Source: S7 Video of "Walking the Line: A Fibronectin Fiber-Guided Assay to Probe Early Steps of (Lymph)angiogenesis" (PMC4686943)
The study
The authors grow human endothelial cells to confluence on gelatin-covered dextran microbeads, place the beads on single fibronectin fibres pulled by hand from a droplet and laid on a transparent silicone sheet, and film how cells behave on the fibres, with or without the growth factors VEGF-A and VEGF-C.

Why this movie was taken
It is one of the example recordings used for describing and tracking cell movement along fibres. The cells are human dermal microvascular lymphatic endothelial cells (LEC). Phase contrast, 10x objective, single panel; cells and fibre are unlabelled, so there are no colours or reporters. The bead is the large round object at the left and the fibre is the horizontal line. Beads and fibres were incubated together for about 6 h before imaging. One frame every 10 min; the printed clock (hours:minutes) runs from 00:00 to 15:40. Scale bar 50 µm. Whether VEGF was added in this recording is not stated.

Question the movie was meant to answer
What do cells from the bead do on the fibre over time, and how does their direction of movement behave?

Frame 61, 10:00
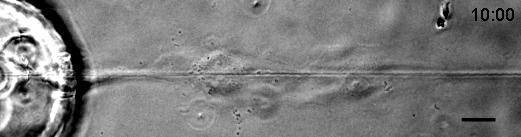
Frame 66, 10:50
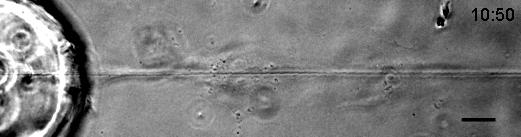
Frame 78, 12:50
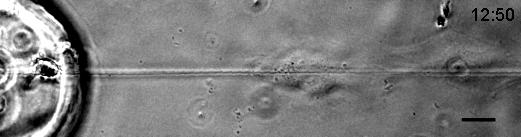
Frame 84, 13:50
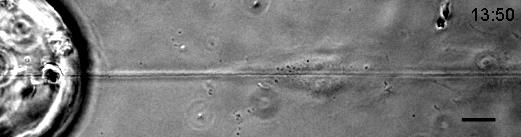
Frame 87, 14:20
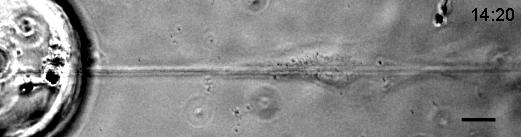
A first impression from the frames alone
The leader stalls and spreads sideways around the time its nucleus crosses the fibre. Seen: the leader's nucleus covers about 40 µm between 11:30 and 12:00, crosses the fibre around 12:10, then hardly moves until 13:10. From 11:50 to 13:30 smooth curved edges lie on both sides of the fibre and well behind the nucleus, suggesting a much broader cell outline than during its earlier narrow advance. It then resumes in the same direction from the opposite side. Established: the nucleus is the stiffest and bulkiest organelle and can limit passage over obstacles. Inference: crossing a raised fibre may act as a mechanical checkpoint, or the cell may lose its polarity temporarily, spread, and then recover the same direction. If the second is right, directional memory survives a pause of nearly an hour.

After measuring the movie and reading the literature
Lead cell slows after nucleus switches fibre side
A lymphatic endothelial cell leading others along a fibronectin fibre slowed for about 70 minutes just after its nucleus flipped quickly to the other side of the fibre; the curved edges seen then are its rear being drawn forward, not a clear new spreading, and what caused the slowing is not known.

First, what went against me. I proposed that the slow phase lies between two tail releases. The test, whether loss of rear texture predicts forward steps over 39 intervals, gave only r = 0.26, p = 0.10 (best of four variants 0.41, p = 0.05, uncorrected; 0.17 outside the event, n = 25). One of the six largest losses came with no movement at all. The link therefore rests on one event, and I lower it to 40%.

What is seen, in 1 of 1 leader. The nucleus moves about 43 µm between 11:30 and 12:00, flips from below to above the fibre by 12:10, then creeps about 21 µm in 70 minutes; template tracking agrees for the creep. At 0.30 µm/min this is the slowest 70-minute run of the track (median 0.90; next slowest 0.62, with the nucleus on one side). It never steps backward. Registration removes drift.

What is not seen. The smooth curves are concave rear margins moving forward, lower side first (11:40-12:10), upper side later (gone by 13:30-13:40). Similar margins occur at f46-47 and f52 without a side change. The cell was already broad on both sides of the fibre. Behind and beside the nucleus it was not wider than two hours before; ahead of it, it may have re-widened relative to the previous hour. The front had left the field, so loss of polarity is untested, but there was no reversal from which direction had to be recovered.

Checkpoint. The flip took at most 10 minutes and followed one of the fastest steps. In S11, the one scorable movie of five opened, the leader's nucleus changes side at f10-11 and again over f11-13, with steps of 125, 138 and then 12 µm/h; its stall follows, with reversal and contraction, and contains a further side change six frames on. Two of these three changes are thus not preceded by slowing, though a stall after the second can be read either way. The follower in the main movie seems to slow before its own side change (by eye). These few events do not support the checkpoint and do not exclude it.

Best reading. Ordinary unsteady migration on a line, cause untested. The nearest opened paper (PMC11062138) describes state switching and rear oscillation over 10-60 minutes on flat lanes; endothelial stop-and-resume on lines is also published (PMC9626447). The source paper plots many near-zero leader steps (S6 Fig) and uneven tracks (Fig 5) but, in the passages and figures viewed, not this event. What is left as new is one coincidence: a nuclear side change with one-sided rear retraction.

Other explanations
1. Nucleus as a mechanical checkpoint at a raised fibre (about 10%). For: the slowest run of the track starts in the interval after the flip, and the nucleus overlies the fibre for most of it (about f74-79); the main-movie follower also changes side during a slow phase. Against: the flip took at most 10 min right after the joint-fastest step; in S11 the leader changes side at f10-11 and f11-13 with steps of 125 and 138 then 12 µm/h, and its stall (from f13-14) is well before its next side change at f19-20. The S11 stall does begin just after the f11-13 change, which can be read for the checkpoint; but it includes reversal and a narrow, contracted cell. The follower slowed by about f76, before its side change at roughly f80-86 (by eye). Fibre height and nuclear shape were not measured.
2. Polarity loss, spreading and recovery of the same direction, i.e. memory (about 7%). For: possible re-widening ahead of the nucleus. Against: no backward step, rear margins keep moving forward, no widening behind or beside the nucleus. Front out of frame and no polarity reporter, so untested.
3. Artefact (about 3%). Drift and mis-tracking are excluded for f74-81. Slow steps of 0-27 µm/h are 0-3 px, near reading error, but the 70-min total is well above it.

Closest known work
Nearest opened: PMC11062138 (passages), a review of 1D migration: cells switch spontaneously between moving and spread states, and the rear can oscillate while the front moves steadily, with periods of 10-60 min. Same: unsteady progress and rear retraction on a similar time scale. Differs: flat lanes, MDA-MB-231 cells, no fibre to straddle. What is left as new: only the coincidence of a nuclear side change with rear retraction on one side, in one cell.
PMC4886529 (passages): run and rest states on ring lanes (tau_rest 6.5 h, MDA-MB-436); it notes nuclear position shifts may matter at short times. Longer rests.
PMC9626447 (passages): endothelial cells on 15 µm lines may stop and round up for hours, then move. Rounding is not seen here.
PMC11378911 (passages): Rho-driven edge retraction cycles in HUVEC on 2D, minutes.
PMC5809563 (passages): 1D/2D nanofibre migration; nothing on nuclear crossing in passages returned.
Not opened, openings seen only: PMC10881163 (abrupt fibroblast rear retractions), PMC9443471 and PMC9982589 (nucleus on suspended fibres).

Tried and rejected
Needed tests: (a) does rear loss predict steps? Run, weak: r 0.10-0.41, p 0.05-0.26, four variants tried, none corrected. (b) Does crossing predict slowing elsewhere? Run by eye in S11 and the follower, few events. (c) Front speed and polarity in the slow phase: cannot be run, front out of frame. (d) Fibre height, nuclear deformation, force: cannot be run in phase contrast.
The first width measure was dropped: threshold inflated by debris and false 52-px values from a dark spot at the crop edge; a check replaces it. Template tracking fails across the flip (scores about 0.5). S6, S9 and S10 cells are too compact or bright to assign a nuclear side; S1 was viewed at low zoom only and contains the S11 event, so it is not independent. My earlier 75% for two-step tail release is withdrawn.

